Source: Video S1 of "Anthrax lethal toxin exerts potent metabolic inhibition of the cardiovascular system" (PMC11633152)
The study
The authors isolate primary cardiomyocytes from the hearts of 1- to 3-day-old mice, culture them, and test what anthrax lethal toxin (protective antigen plus lethal factor, 1 µg/mL each, 24 h) does to them, including to their contraction.

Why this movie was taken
It is one of three recordings (Videos S1 to S3) of control cardiomyocytes that received no toxin, for comparison with three recordings of toxin-treated cells (Videos S4 to S6). No fluorescent marker or stain is mentioned; the view is greyscale, single panel. The file appears to be a tablet screen recording of a microscope app ("ECHO Pro" is printed on screen). The first and last frames show the tablet's control panel over a blurred, darkened view; these icons and the round on-screen button are not part of the sample. Frame interval, real duration, magnification and scale are not stated, and many frames are duplicates.

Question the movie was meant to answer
Do untreated cardiomyocytes move in culture, and if so, how often, with what rhythm, and where in the field?

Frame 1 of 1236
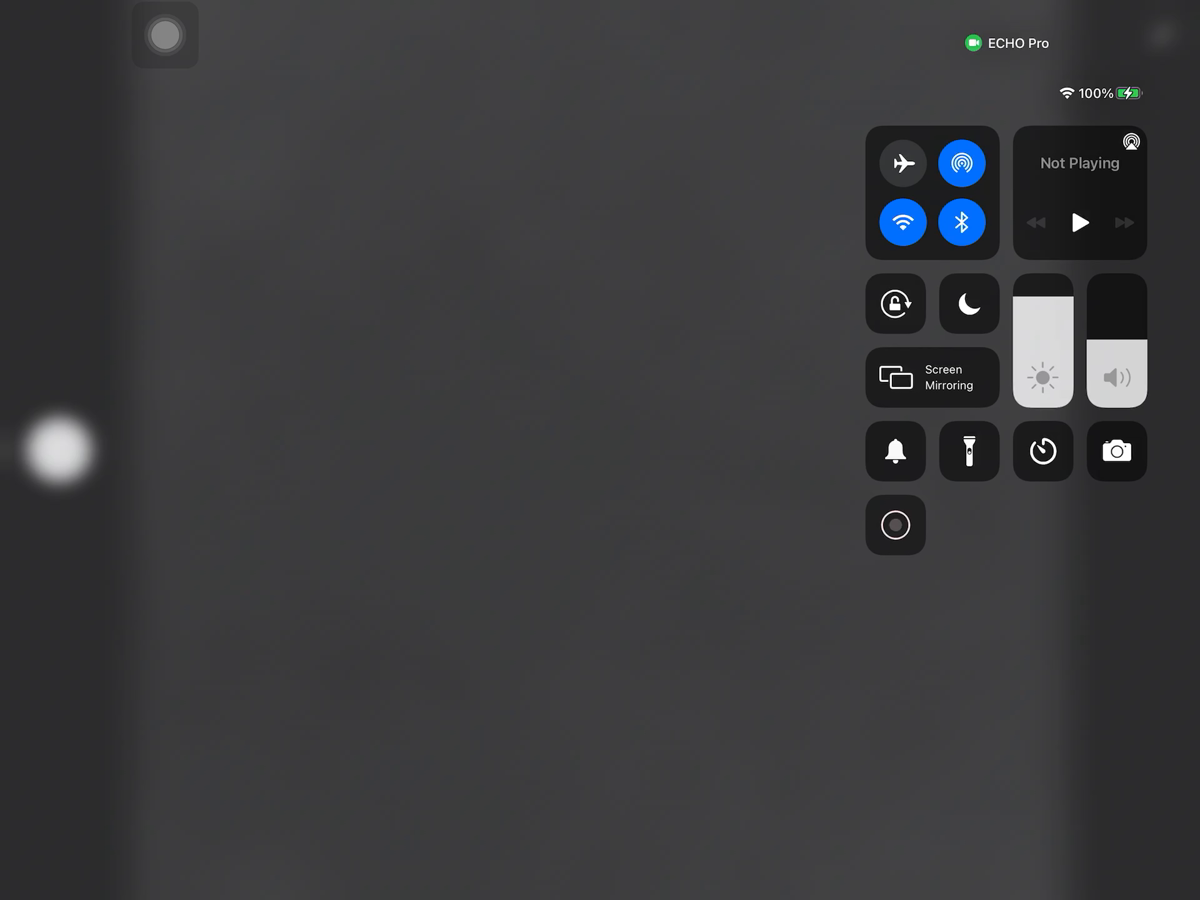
Neonatal mouse cardiomyocytes, isolated from hearts 1 to 3 days after birth, have been plated here without toxin. In other cultures such cells attach, spread, reconnect and often beat without nerve or pacing input. Some cells drift to threshold on their own through pacemaker currents and calcium cycling. Each action potential then opens L-type calcium channels, the entering calcium releases more from the sarcoplasmic reticulum, and myosin pulls on actin in the sarcomeres until SERCA and sodium-calcium exchange clear the calcium and the cell relaxes. Gap junctions can pass the excitation on, so coupled neighbours beat together while isolated clusters keep their own rhythm. Non-muscle cells such as fibroblasts usually come along in these preparations and would move only if pulled.

The experiment asks whether this contractile machinery survives lethal toxin, in which protective antigen delivers lethal factor, a protease that cleaves MEK kinases, into the cytosol. These untreated cells set the baseline: whether they beat, how regularly, and whether together.

Their present state cannot be read. The culture lies blurred and darkened behind the tablet's control panel, with no cell borders resolved, so this frame shows neither beating nor quiescence.

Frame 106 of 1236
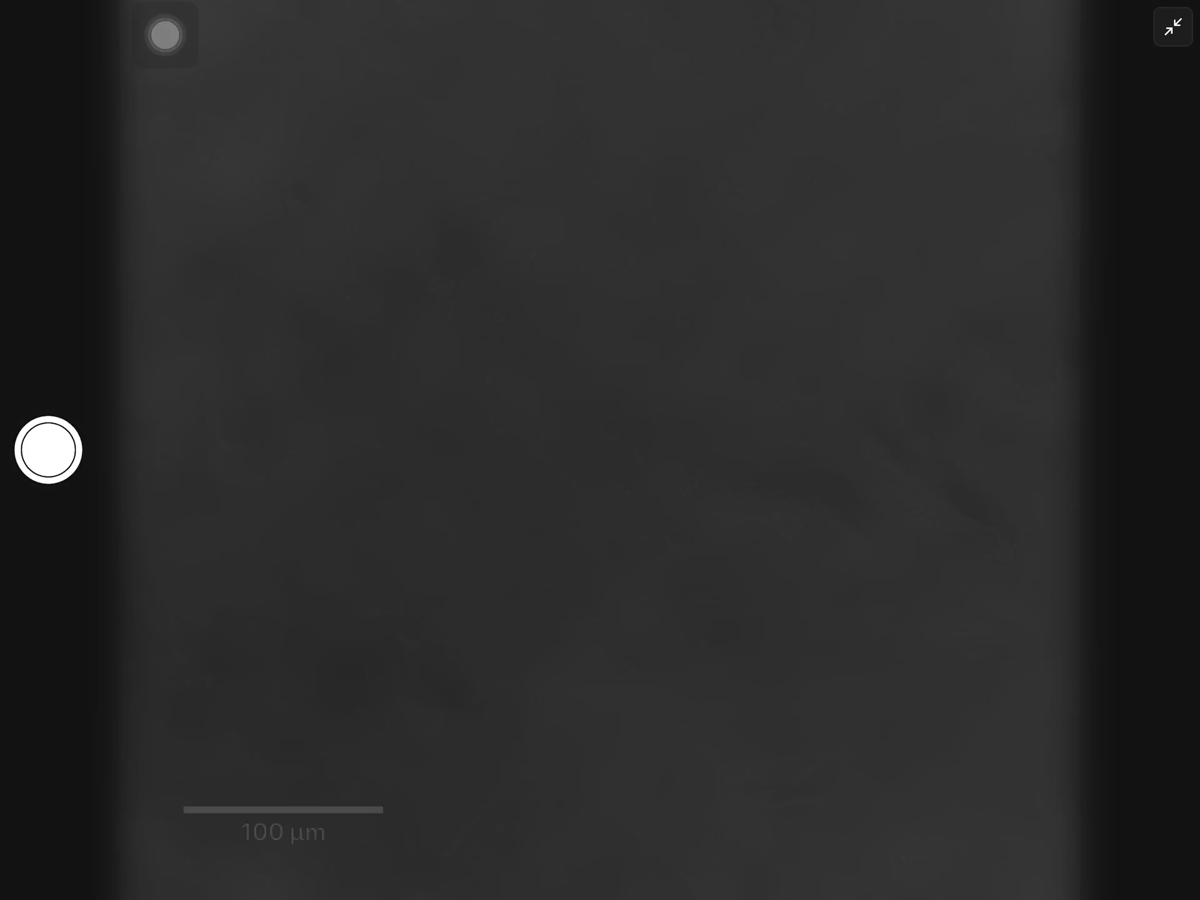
The cardiomyocytes still give no readable sign of beating or rest. What changes over this interval is the blurred overlay lifting as the control panel closes, so the gradual appearance of structure is not cells spreading or contracting.

The culture does begin to show its layout: faint dark patches and oblique streaks emerge, and the 100 µm bar now visible puts the field at nearly half a millimetre across. The clearest streak is roughly 70 to 80 µm long, a plausible length for a spread, elongated cell or a short strand of joined cells. Such a shape would suit a cardiomyocyte with myofibrils aligned along its long axis, but a fibroblast can look the same, and without resolved borders or striations I can't tell which it is. Rhythmic shortening, once the view clears, would be the better test, although a passive cell pulled by a beating neighbour would also move.

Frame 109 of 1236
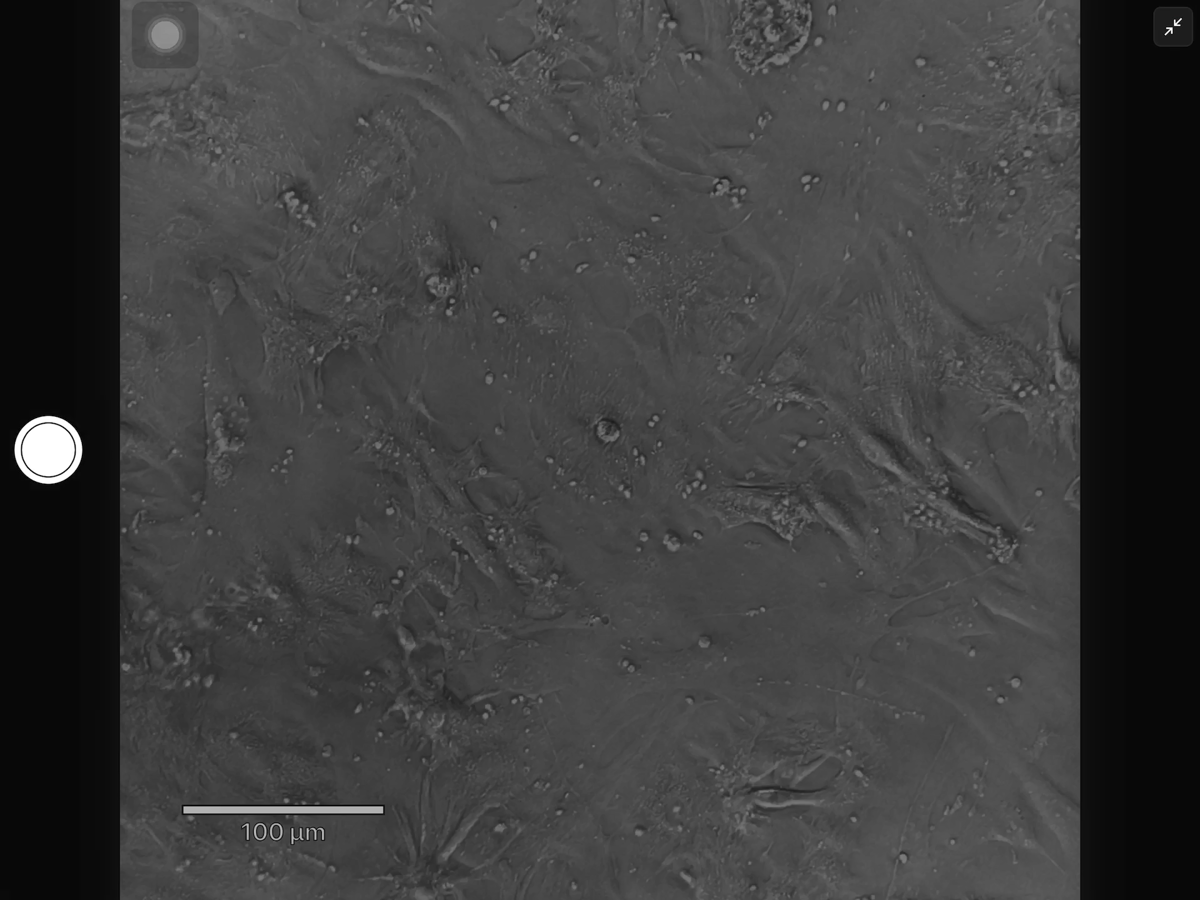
The cultured heart cells can now be read as a living layer: attached and widely spread, in a thin, nearly continuous sheet. Broad flat cells with granular centres and fine parallel lines, which could be stress fibres or myofibrils, lie beneath thicker, spindle-shaped cells. Flat cells like these are often fibroblasts in neonatal heart preparations, while the thicker cells are better cardiomyocyte candidates, because packed myofibrils give a cell depth. No striations are resolved, so identity remains a guess.

The oblique streak I measured at 70 to 80 µm is part of a strand about 120 µm long, apparently thick cell bodies joined end to end or overlapping. If they share gap junctions, they could beat as one unit and tug on the sheet around them. Small bright bodies and a granular clump about 40 µm wide are probably blebs, debris and unspread or dying cells left from isolation.

The overlay's clearing accounts for the change, so beating is still untested.

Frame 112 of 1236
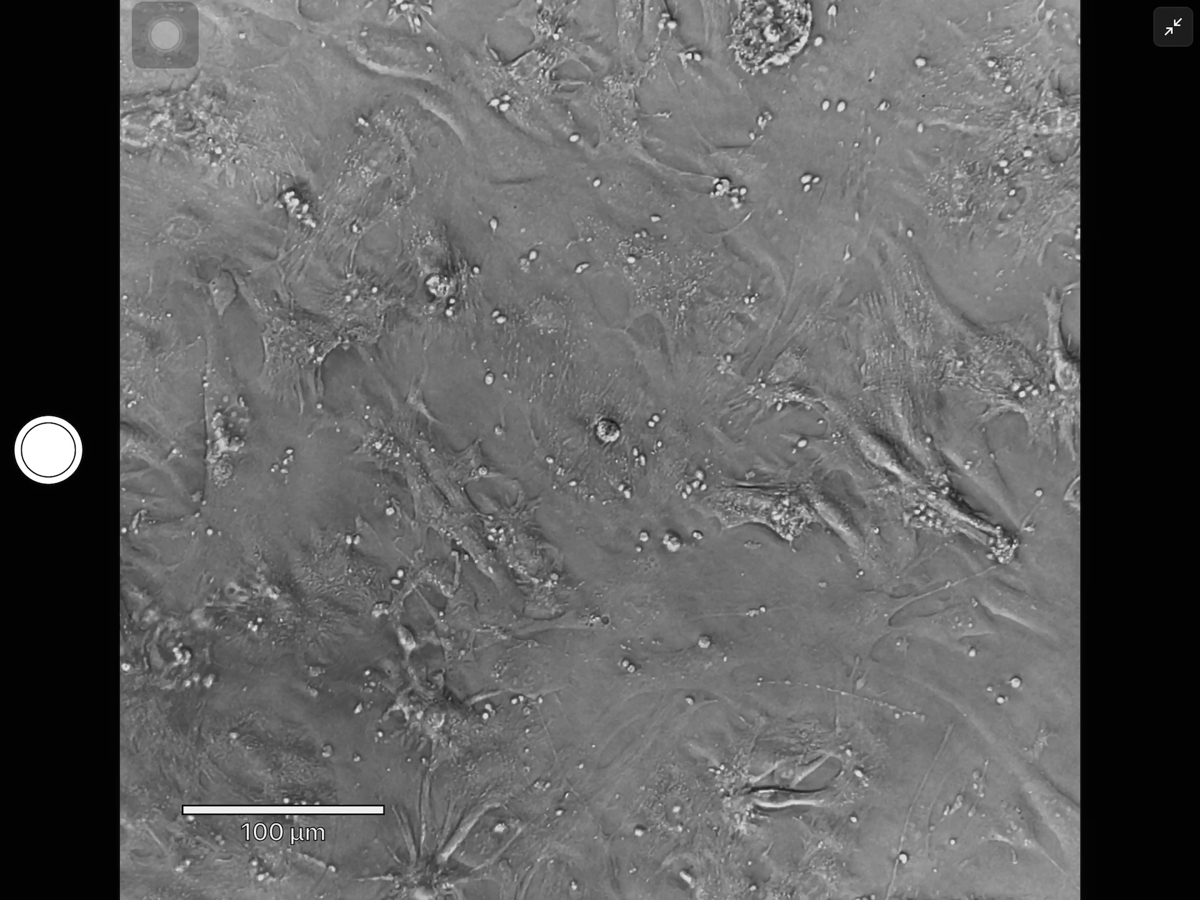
The heart cells hold their shape and position over this interval. The thick strand, its ends and the small bodies lying around it keep the same spacing, so no contraction is visible. The stronger contrast is the last of the overlay clearing. Three frames, some possibly duplicates, could easily fall within the relaxed pause between beats, when cytosolic calcium is low and troponin-tropomyosin keeps myosin off actin, so this stillness does not show that the cells are quiescent.

The sharper view does show how force could spread. The upper spindle-shaped body in the strand has a paler oval centre, probably its nucleus, and a broad flat cell full of parallel fibres runs down to meet the strand. If the strand contracts, that flat cell should be dragged along its fibres, and if the flat cell is itself a cardiomyocyte, it could shorten actively. The fibres have a beaded look, but sarcomeres of about 2 µm would be barely resolved here, so the beading cannot identify them as myofibrils.

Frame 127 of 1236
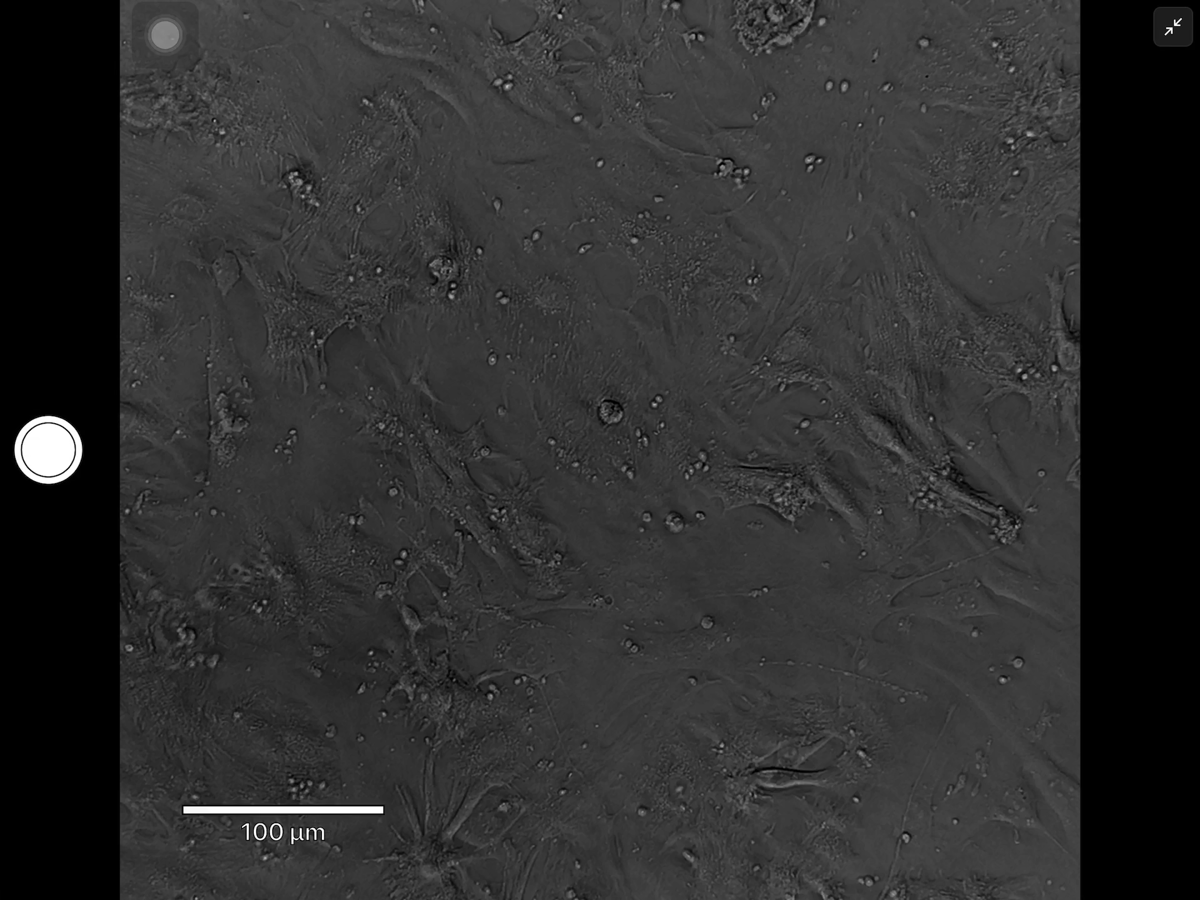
The heart cells cannot be tested for beating here, because the recording seems to hold one picture for most of the interval. Up to the last brighter frame, nothing in the culture moves at all, not even the faint flicker of a live image, so the stillness of the thick strand and of the flat cell above it is not evidence of rest.

The whole culture then appears about 10 µm away from its earlier place as the image darkens. The strand, the loose round bodies and cells on the far side of the field are displaced in nearly the same direction by nearly the same distance. A beat would shorten the strand and pull its attached neighbours inward, leaving distant or unattached bodies behind, so a stage or dish movement with an exposure or lighting change is the likelier cause.

The dimming therefore says nothing about cell health. The untreated cells may be beating or resting behind the held picture, and any small twitch during the jump would be masked, so the beating test needs steady, live frames.

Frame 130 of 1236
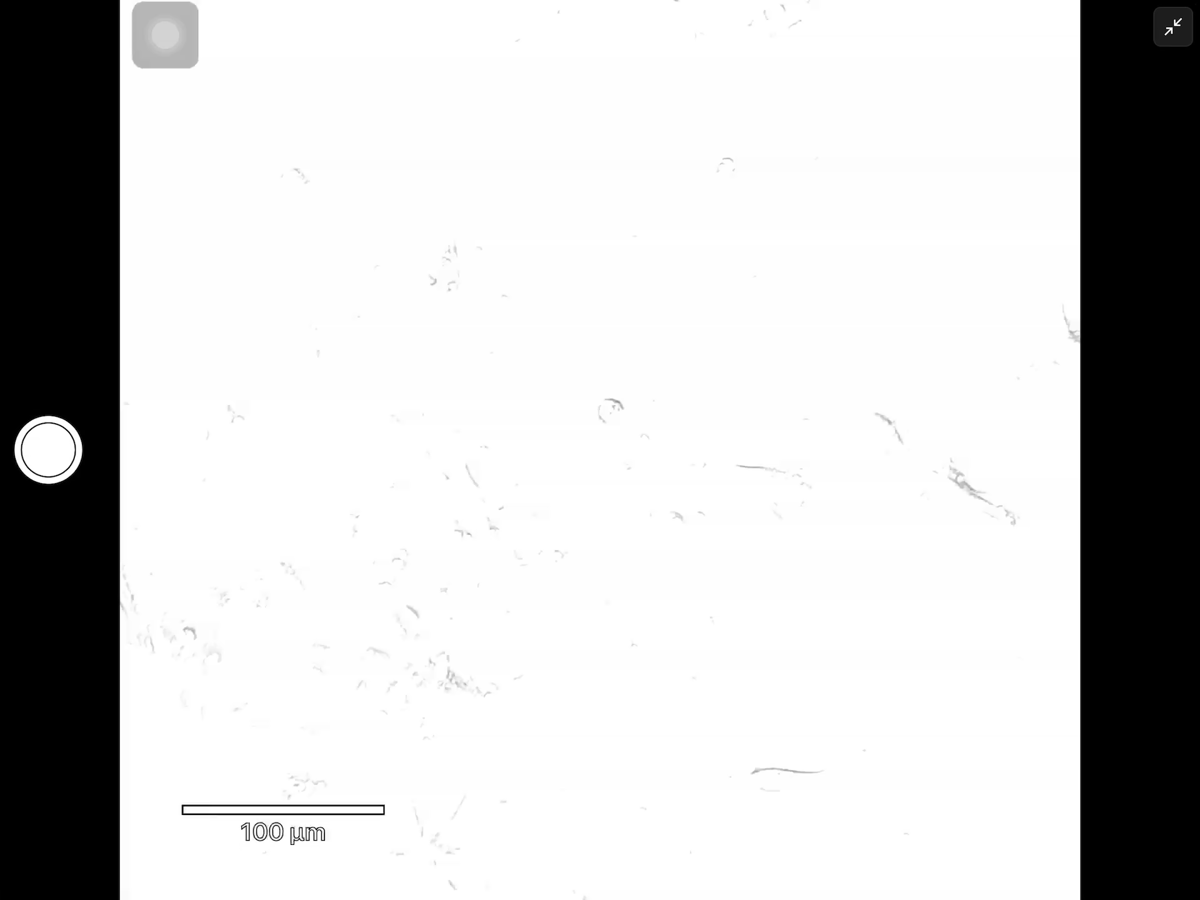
The heart cells have not visibly moved or contracted. The culture whites out within two or three frames because the recording is overexposed, and the flat cells of the sheet vanish from view rather than detaching or dying. This supports reading the earlier dimming as an exposure or lighting change.

The thickest structures still leave dark edges: the strand of spindle-shaped bodies, a separate slender cell near the lower part of the field, and the round body at the centre. All lie within about a micrometre of where they were, so the whole culture hardly shifts over these few frames and the strand shows no obvious shortening. Their persistence fits real depth, since steep cell edges bend light strongly. That keeps the strand a reasonable cardiomyocyte candidate, but rounded, dying cells and debris survive the whiteout too, so depth alone doesn't identify muscle.

Small twitches, or any pull on the flat cells, would be lost in this glare, so beating remains untested.

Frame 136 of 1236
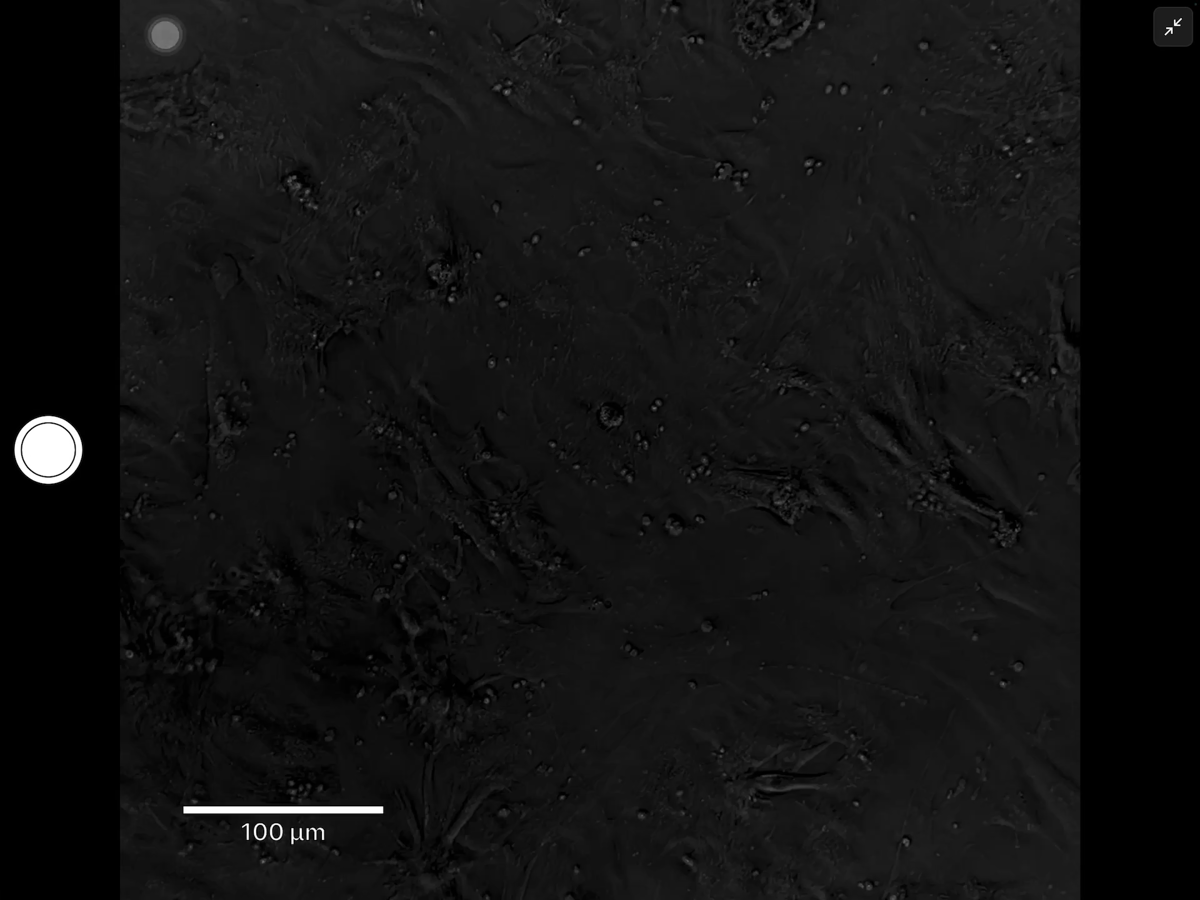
The heart cells have come through the whiteout unchanged: the flat cells are back in place between the thick ones as soon as the exposure drops, so they had neither detached nor died. The strand, the central round body and the lower slender cell sit within a few micrometres of where their dark edges lay in the glare. I see no shortening of the strand and no inward pull on its neighbours. With so few usable frames, a relaxed pause between beats and true quiescence still look the same.

The darker view adds to the map of where force could arise. Another group of elongated cells lies beside the strand, and the slender cell is not isolated but flanked by thin, spread processes. Toward the lower edge, several long processes converge on one point, probably a shared anchorage or a contracted cluster. Any cardiomyocytes among these groups could beat together if coupled, or separately if not.

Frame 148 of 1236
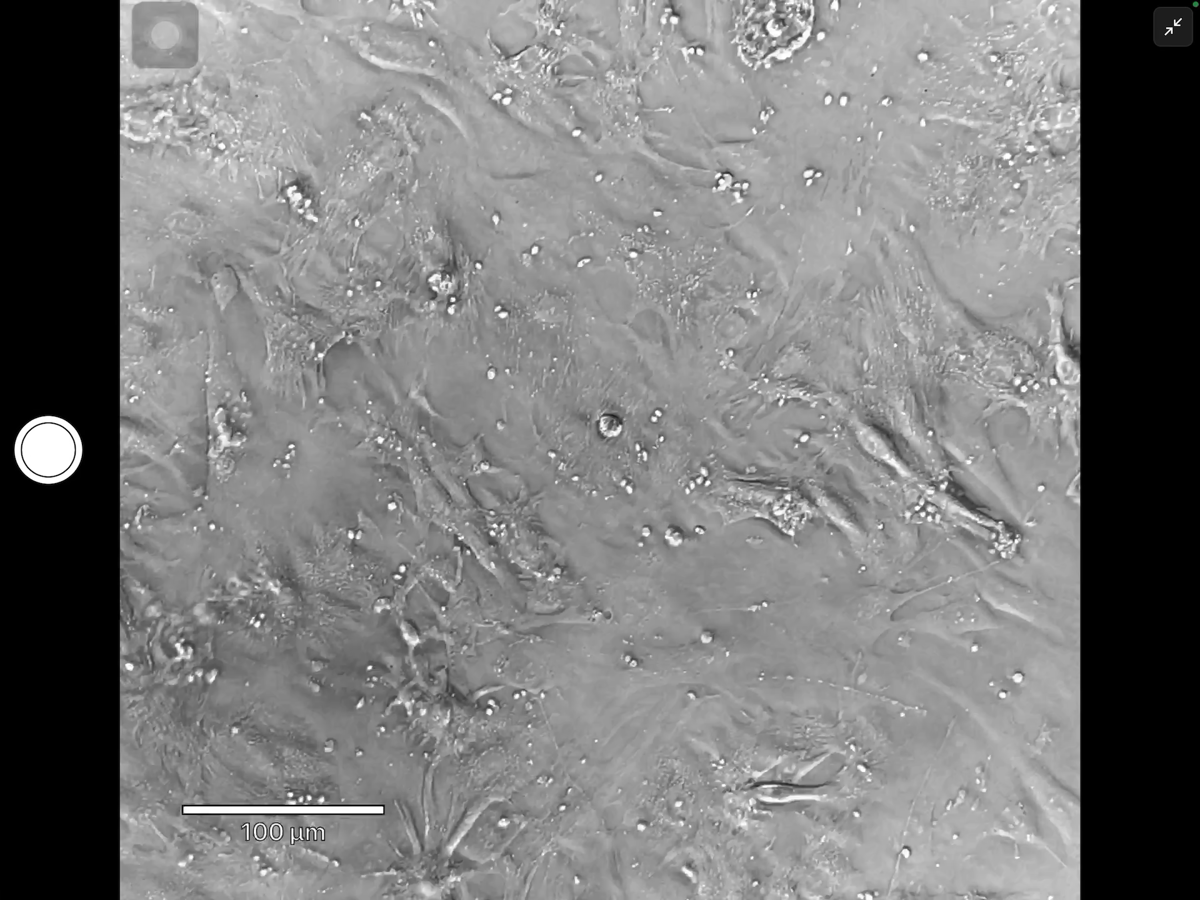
The heart cells show no beat that can be separated from a steady slide of the whole culture, about 5 µm in one direction. The strand, the central round body, loose bodies and cells across the field move by nearly the same amount, little by little and without a return stroke. A contraction would shorten fast, relax back and change the spacing between neighbours, so continuing dish or stage movement is the likelier cause. In these dark frames a stroke of a micrometre or two could still be hidden under the slide.

The restored exposure shows the sheet intact, so the darkness was not cell loss. The flat cell above the strand fans out in parallel fibres that converge toward it, which suggests a shared line of tension, though standing tension in stress fibres would give the same look without any beating. A beaded thread about 80 µm long crosses the flat sheet, possibly a thin cell process or retraction fibre. If beating starts, shortening between these landmarks will separate it from drift.

